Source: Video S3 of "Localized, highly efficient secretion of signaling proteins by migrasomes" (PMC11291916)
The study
Migrasomes are large vesicular organelles, about 2 µm across on average, that form on retraction fibers, the thin membrane tethers at the trailing edge of migrating cells. They contain smaller intraluminal vesicles. Using cultured L929 cells (mouse), the authors ask where these vesicles come from and which motor proteins, if any, are involved.

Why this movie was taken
It belongs to the tests of Myosin-5a, an actin-based motor known to carry vesicles. The cells stably express GFP-Myo5a (Myosin-5a, shown yellow) and T4-mCherry (Tspan4, the label used here for migrasomes and cell membranes, shown cyan). No drug treatment is stated. Single panel, two colours merged; live fluorescence imaging of cells, which were plated on fibronectin for such experiments. The stated interval is 90 s; 101 frames, with the printed clock (HH:MM) running from 00:00 to 02:25. Scale bar 20 µm.

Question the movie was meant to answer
Where is the Myosin-5a signal in a migrating cell, and does its position or brightness change over time relative to retraction fibers and migrasomes?

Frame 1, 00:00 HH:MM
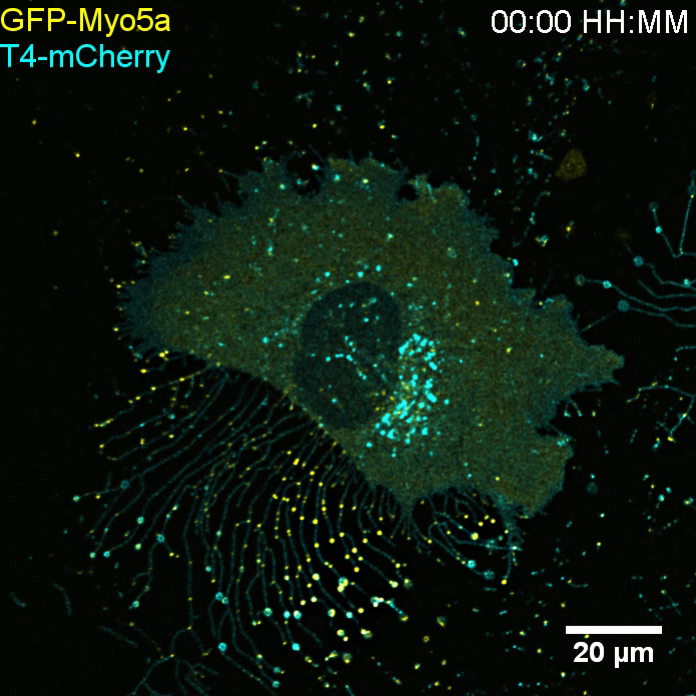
This L929 fibroblast is polarised and already migrating: its broad lamella faces away from a smooth, concave rear edge, where dozens of retraction fibers stay anchored to the fibronectin as the body pulls ahead. Tspan4 outlines these tethers and the migrasomes, the round swellings along them and at their far ends; in other work, Tspan4 recruited onto swellings lets them grow and stay stable (PMC9950420). Tspan4 also fills a cluster of compartments beside the nucleus, probably endosomes and lysosomes, perhaps with some Golgi.

Myosin-5a normally walks along actin toward the barbed ends, carrying vesicles, so the test is whether it is associated with cargo entering the fibers. It is already polarised. The cell body holds a diffuse pool, probably cytosolic and largely excluded from the nucleus, with scattered puncta and a denser group among the perinuclear Tspan4 compartments. Small puncta line the rear margin at the fiber bases, and this rim carries about 1.7 times the Myosin-5a of the front rim at similar Tspan4, although a thicker rear could contribute. Bright puncta string along the rear fibers, and many distal migrasomes carry both labels. Smaller dots also mark the ends of short protrusions at the lateral edge, where actin barbed ends would be expected. One frame cannot tell whether the rear puncta were transported there, left behind or trapped, nor whether each is a vesicle or a motor cluster. The fibers and dots beyond the cell are probably remnants of earlier migration.

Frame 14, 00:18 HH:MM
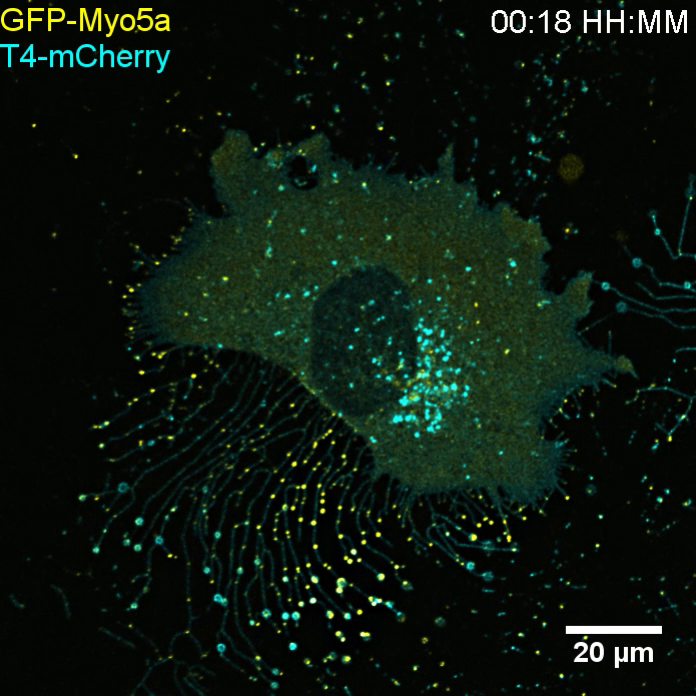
The fibroblast keeps crawling away from its anchored rear: the nucleus and its Tspan4-rich compartments shift forward together by about 5 µm, roughly 0.25 µm/min. Blunt lobes push out along the front, probably by actin polymerisation, and one now overlaps a remnant migrasome. Uptake cannot be judged. Myosin-5a looks stronger in these lobes, but diffusely, so extra cytoplasmic thickness is as likely as recruitment.

As the rear and lateral edges withdraw by about 4 µm, the retraction fibers lengthen at their bases while the distal migrasomes hold their positions, as expected of adhesive tethers. A few distal fiber sites that already held Myosin-5a gain Tspan4 and round up, so migrasomes are probably growing there. Puncta far out on the fibers hardly move. At the lateral margin, however, most of those that can be followed (7 of 11) ride more than 1 µm inward with the edge, at the tips of short tethers. Myosin-5a therefore seems to stay with protrusion tips while these are still being drawn in, and to become fixed only farther out. Outward movement from the body is rare at this interval. The diffuse body pool shows no depletion.

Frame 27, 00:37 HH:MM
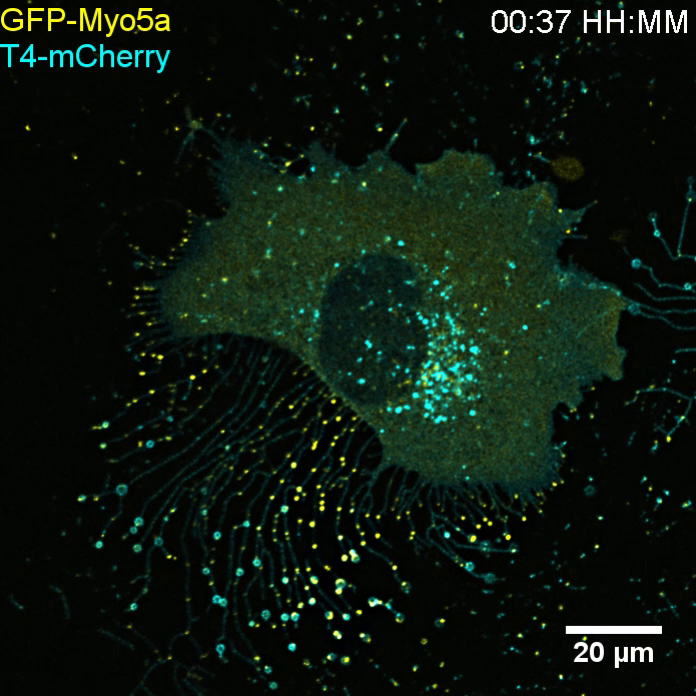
The fibroblast is reorienting as it crawls. Its front flank, where two blunt lobes stood, loses ground: between 00:24 and 00:29 one lobe collapses into a narrow, spiky strand still attached at its tip. Meanwhile a broad lamella spreads on the side facing the neighbouring remnant fibers, filling the gap between earlier projections, mostly after 00:29. The nucleus follows a little more slowly, at just under 0.2 µm/min. Protrusion has probably shifted to one sector while adhesions elsewhere yield. The new lamella now reaches the old fibers and covers some of them, but uptake still cannot be told from overlap.

The lateral edge withdraws another 2–4 µm, and several of its Myosin-5a dots again travel inward with it, the brightest by about 4 µm, while others farther out on the tethers stop. Tips thus appear to be drawn in until they catch on the substrate. Along the rear, small puncta line the margin and newly exposed fiber bases carry a few bright ones; neighbouring puncta there close up into single brighter spots, and they could have entered from the body or been trapped as the membrane withdrew. Farther out, more fiber sites holding Myosin-5a swell into Tspan4-rich migrasomes. Those already present hold position, and the diffuse body pool is not depleted.

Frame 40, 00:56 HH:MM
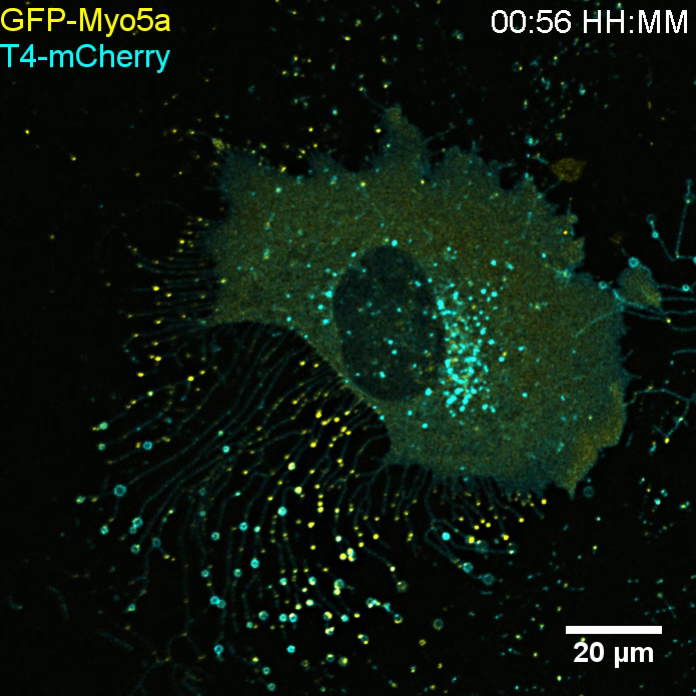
The fibroblast now sheds its lateral edge faster: it withdraws 10–12 µm, mostly after 00:46, versus 2–4 µm over the previous interval. The attached strand from the collapsed lobe also shortens, probably because adhesions yield under contraction. As the body leaves, a new bundle of retraction fibers is exposed. The Myosin-5a puncta at the fiber ends are not simply left where they first stood: about half of those followed slide inward by 1–3 µm, a row of neighbours closes up into one brighter spot between 00:37 and 00:42, and most then stop as the edge runs on without them. In other work, small puncta on fibers also move and coalesce before they swell (PMC9950420). The freshly exposed lengths carry fewer bright puncta than older ones, which favours collection at tips and anchor sites over continuous delivery, although entry from the rear margin remains possible.

On the middle and distal rear fibers, several more sites fill with Tspan4 and become round migrasomes, many at places that already held Myosin-5a. One of the brightest has little.

Protrusion continues opposite the rear: the lamella fills in toward its lower flank, a pointed lobe extends at the front, and a small lobe spreads over remnant fibers. Diffuse Myosin-5a is stronger in several lobes, again perhaps from thickness. The nucleus advances at about 0.2 µm/min.

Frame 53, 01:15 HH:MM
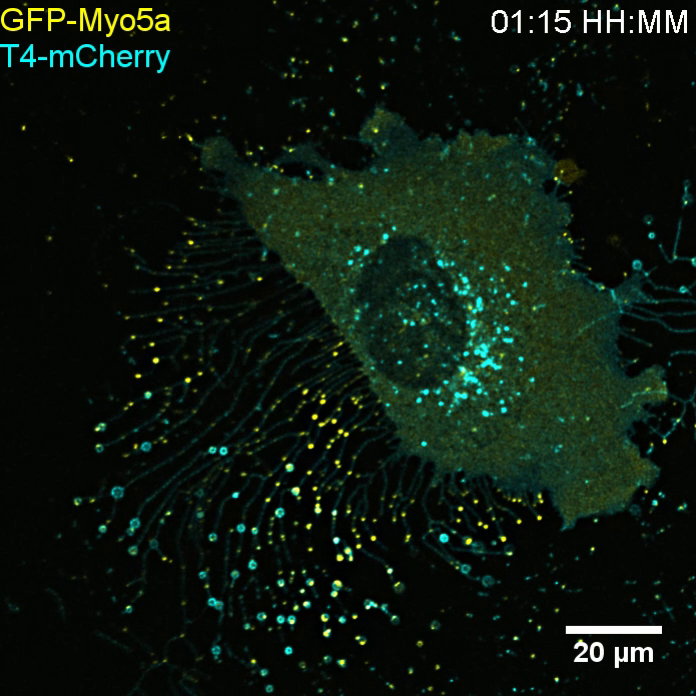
The fibroblast releases the corner that pinned one end of its concave rear. The corner retreats 20 µm or slightly more, mostly between 01:02 and 01:09, and the margin straightens, as expected if contractile tension had been holding an arc between two adhesions and one gave way. The nucleus then advances slightly faster, at about 0.3 µm/min, perhaps because less adhesion holds it back.

This retraction lays bare long new fiber segments that are visible by Tspan4 but carry only sparse, mostly faint Myosin-5a. One bright punctum is a clear exception: it follows the retreating corner for about 20 µm at roughly 1 µm/min, probably on a tether tip that had lost its grip and was pulled in. The other bright dots at the older fiber ends now barely move, so anchored and free tips behave differently. Directed motor transport is not needed to explain either, though it is not excluded.

Distal migrasomes hold position. At about 01:10 a second one swells beside an earlier bright migrasome midway along the fibers, and both carry little Myosin-5a, so a Myosin-5a punctum does not mark every site. The body pool is not depleted.

Protrusion shifts again: lobes advance about 7 µm at the lower front, while the small lobe over remnant fibers shrinks to a strand. Diffuse Myosin-5a remains stronger in several lobes, still compatible with thickness.

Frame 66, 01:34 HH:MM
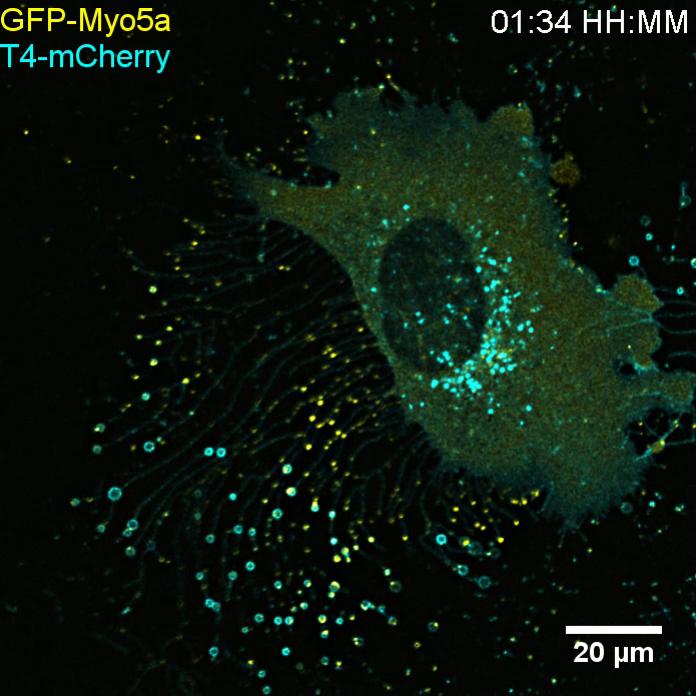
The fibroblast pulls its body away from the rear faster than before, at about 0.4 µm/min by the nucleus. Its margin, almost straight at 01:15, bows inward by roughly 6 µm beside the nucleus, while the upper corner thins to a tail still held at its tip. This supports contractile tension on a margin pinned between adhesions. The newly bared fiber bases again carry few bright Myosin-5a puncta, and most older puncta farther out hold position.

On the upper fibers the parked Myosin-5a spots begin to change. The largest, at rest since about 00:45, becomes rounder and gains Tspan4 from about 01:26, and a few others follow. Myosin-5a was thus present there some 40 min before the Tspan4-rich swelling, the order expected if it, or what it carries, marks a site where a migrasome then grows; strong adhesion at the same spot could produce the same order. In the oldest migrasomes Myosin-5a is dimmer than at the start while Tspan4 is not.

The front merges separate lobes into a broader lamella, and lobes re-expand over the remnant fibers. Diffuse Myosin-5a marks successive lobes briefly, then fades where the lamella remains, including at the lower front. Thick young lobes that flatten would explain this, since cytosolic signal falls relative to membrane Tspan4; transient recruitment is still possible.

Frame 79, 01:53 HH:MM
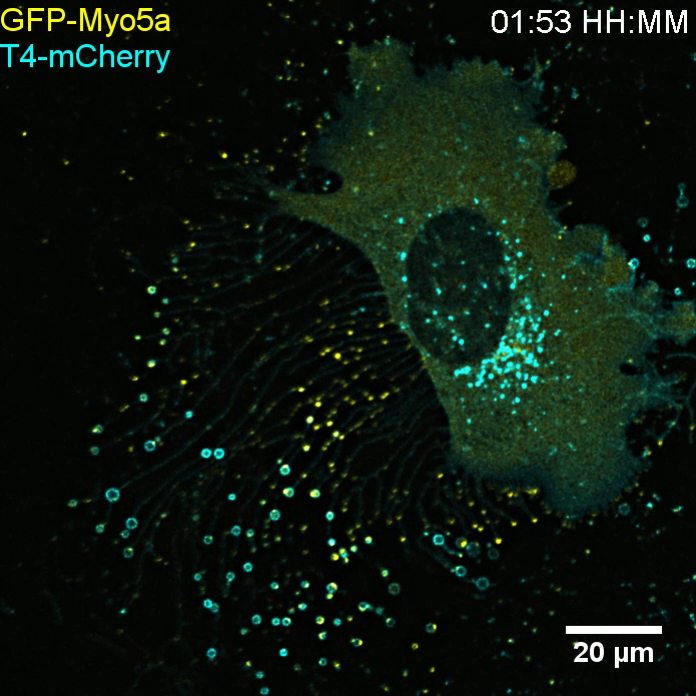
The fibroblast keeps advancing at about 0.3 µm/min, and the strain on its rear is resolved at the upper corner. The tail held there withdraws about 10 µm and splays into thin strands, probably as its adhesions yield. Meanwhile the margin behind the nucleus bows in by another 6–8 µm, leaving a new, sharper lower corner as the next likely anchor. The freshly bared fiber bases again carry sparse, mostly weak Myosin-5a, while older puncta and distal migrasomes stay put. More of the parked upper puncta now fill with Tspan4, and the largest shows a Tspan4 ring with Myosin-5a inside or on it, so migrasomes are growing where Myosin-5a already sat.

Protrusion now strengthens at the upper front, which gains about 10 µm. Its young lobes are briefly rich in diffuse Myosin-5a around 01:40–01:44, then dim as they join the lamella, again fitting flattening, though recruitment is not excluded. On the flank, a new lobe with Tspan4-rich folds, probably ruffles, reaches a remnant migrasome, which remains outside its edge: contact, with no visible uptake.

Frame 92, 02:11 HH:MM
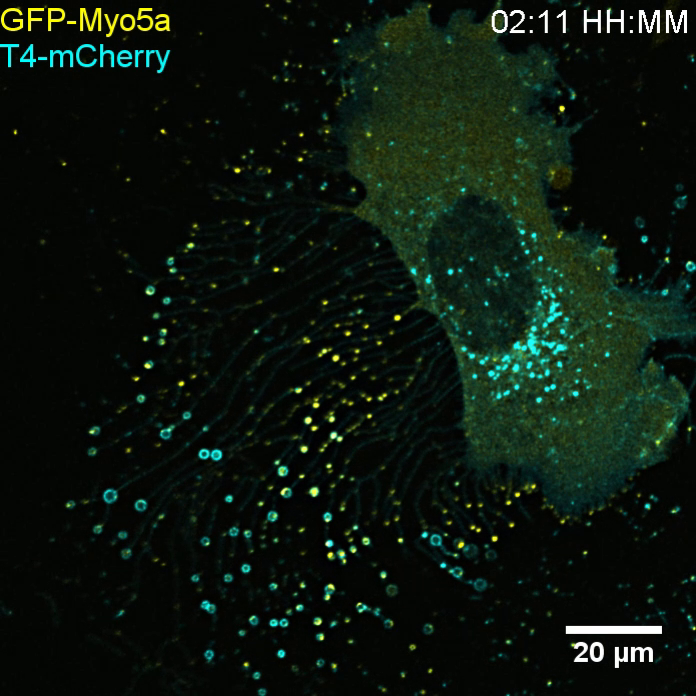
The fibroblast completes its upper-rear release: the tail that was splaying at 01:53 withdraws by nearly 20 µm, leaving a thin strand, while the margin behind the nucleus retreats another 7–8 µm. The nucleus advances at about 0.3 µm/min. Most distal migrasomes hold position, but two slide about 4 µm toward the cell, probably because taut fibers pulled them past failing attachments. New Tspan4-rich migrasomes appear in the largest wave so far, about ten sites on the upper and central fibers, most of which already held a Myosin-5a punctum.

Newly bared fibers still carry sparse Myosin-5a, with one exception: a smear on a fiber near the margin draws together into one bright punctum by about 02:03, then rides 3–4 µm toward the cell while neighbours stay still. Local clustering followed by a pull on that fiber explains this better than delivery outward. Older migrasomes show no Myosin-5a gain.

Protrusion advances about 8 µm at the upper front, and a late lobe near the lower flank spreads over remnant Myosin-5a fibers, so puncta there may lie beneath it. The flank lobe collapses and drags the remnant migrasome it touched about 7 µm to the cell edge by 02:00, where it remains a distinct Tspan4 ring or spot. The cell has captured it mechanically; internalisation is unproven.

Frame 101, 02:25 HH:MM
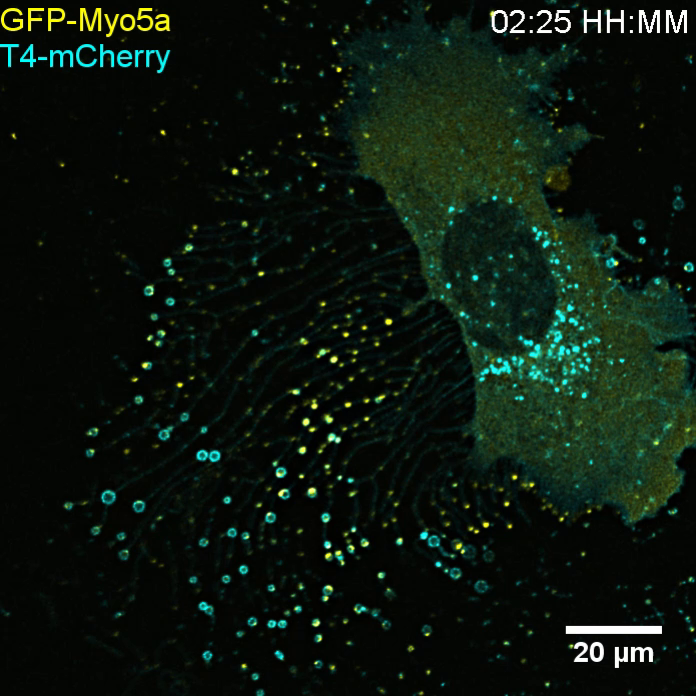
The fibroblast completes the turnover at its upper rear: the last tail is absorbed, the former corner withdraws about 8 µm, and the margin rounds off smoothly, as expected once its adhesions release. Behind the nucleus the margin retreats about 3 µm, with the nucleus still near 0.3 µm/min. Protrusion favours the lower flank, where the edge gains roughly 6–8 µm and narrows the gap between lobes. Its young rim is rich in diffuse Myosin-5a, while the upper front stalls and dims, again consistent with thick lobes flattening.

The bright punctum near the rear margin springs back about 2.5 µm outward between 02:13 and 02:16, then rests. Its quick return after being drawn toward the cell fits recoil of a stretched fiber better than steady motor-driven movement. Other puncta and distal migrasomes hold position, and about six more fiber sites gain Tspan4. A column of migrasomes now stands on the upper fibers where Myosin-5a dots had parked. Over the movie, Myosin-5a thus gathers at tips and anchor points and often precedes migrasome growth there, although where it was loaded, and whether it is needed, cannot be seen.

The captured remnant migrasome stays as a Tspan4 ring at the flank edge, arguing against completed uptake. A thin process beside it carries Myosin-5a at its tip at 02:19 and folds back by 02:25.

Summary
A migrating L929 fibroblast extends lamellae by probable actin polymerisation while its adherent rear withdraws, drawing membrane into retraction fibers on which migrasomes swell. Relative to those fibers its nucleus moved about 38 µm in 145 min, at 0.2–0.4 µm/min. It reoriented by 00:37, when a front lobe collapsed and a lamella spread over old fibers. It then shed its lateral edge (00:46–00:56), released a rear corner (01:02–01:09) and absorbed a second tail (01:53–02:25). Between releases the margin bowed inward, as expected of contractile tension held between adhesions.

Each later withdrawal bared new fiber lengths with sparse, mostly weak Myosin-5a. Puncta far from the edge stayed within about 0.2 µm over each interval, but many at the lateral edge first rode inward on retracting tips, some merging, and then parked. Meanwhile migrasomes multiplied: countable Tspan4 swellings in the rear field rose from about 45 to 80. Of 41 newly filled sites, 68% had clear Myosin-5a at the same place about 15 min earlier, against 23% of random nearby fiber positions. Diffuse Myosin-5a brightened in young lobes and dimmed as they spread, probably reflecting thickness. One remnant migrasome was dragged to the cell edge (01:53–02:00); uptake was never shown.

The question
The movie answers this well for location. Throughout, Myosin-5a is diffuse in the cytoplasm, largely excluded from the nucleus, and stronger along the rear margin than the front rim. Bright puncta sit on retraction fibers, at protrusion tips and on many migrasomes. Position does change: tip puncta follow the retreating edge by a few micrometres before anchoring (00:00–00:45), one rides about 20 µm with the released corner (00:56–01:15), and one is pulled toward the cell and springs back (02:03–02:16). Clear outward movement is rare and at most about 3 µm, so these frames neither show nor exclude transport from the body. Over time, Myosin-5a spots become migrasomes, most plainly on the upper fibers from 01:26. The oldest migrasomes lose about 40% of their Myosin-5a signal while keeping Tspan4, but remnant spots away from the cell dim as much, so bleaching may account for it. The body pool is not depleted. Vesicle identity and a requirement for Myosin-5a remain untested here.

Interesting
First, lateral protrusion tips hold Myosin-5a at 00:00, these dots merge and park by about 00:45, and the same spots swell with Tspan4 from 01:26. I am confident of the order and place, not of cause, since adhesion could fix both. In other work small fiber puncta coalesce and Tspan4 arrives second (PMC9950420), which this order resembles. Faster tracking, an integrin marker and Myosin-5a knockdown would separate these.

Second, migrasomes differ in label: a bright Tspan4 pair midway along the fibers, one member from about 00:35 and the other from about 01:10, carries little Myosin-5a, while others hold both. Myosin-5a is therefore not visible at every growing site. This could reflect different cargo or age. Ratio measurements followed by correlative electron microscopy could count intraluminal vesicles in each class.

Third, distal fibers continuous at 00:00 are faint or invisible by 02:25, with Tspan4-positive fiber area there falling to about 40%, while old migrasomes and the cell body keep their Tspan4. Bleaching alone is therefore an unlikely cause. Tspan4 may drain into migrasomes, or fibers may thin or break. A general membrane dye and FRAP of fibers and migrasomes would test this.

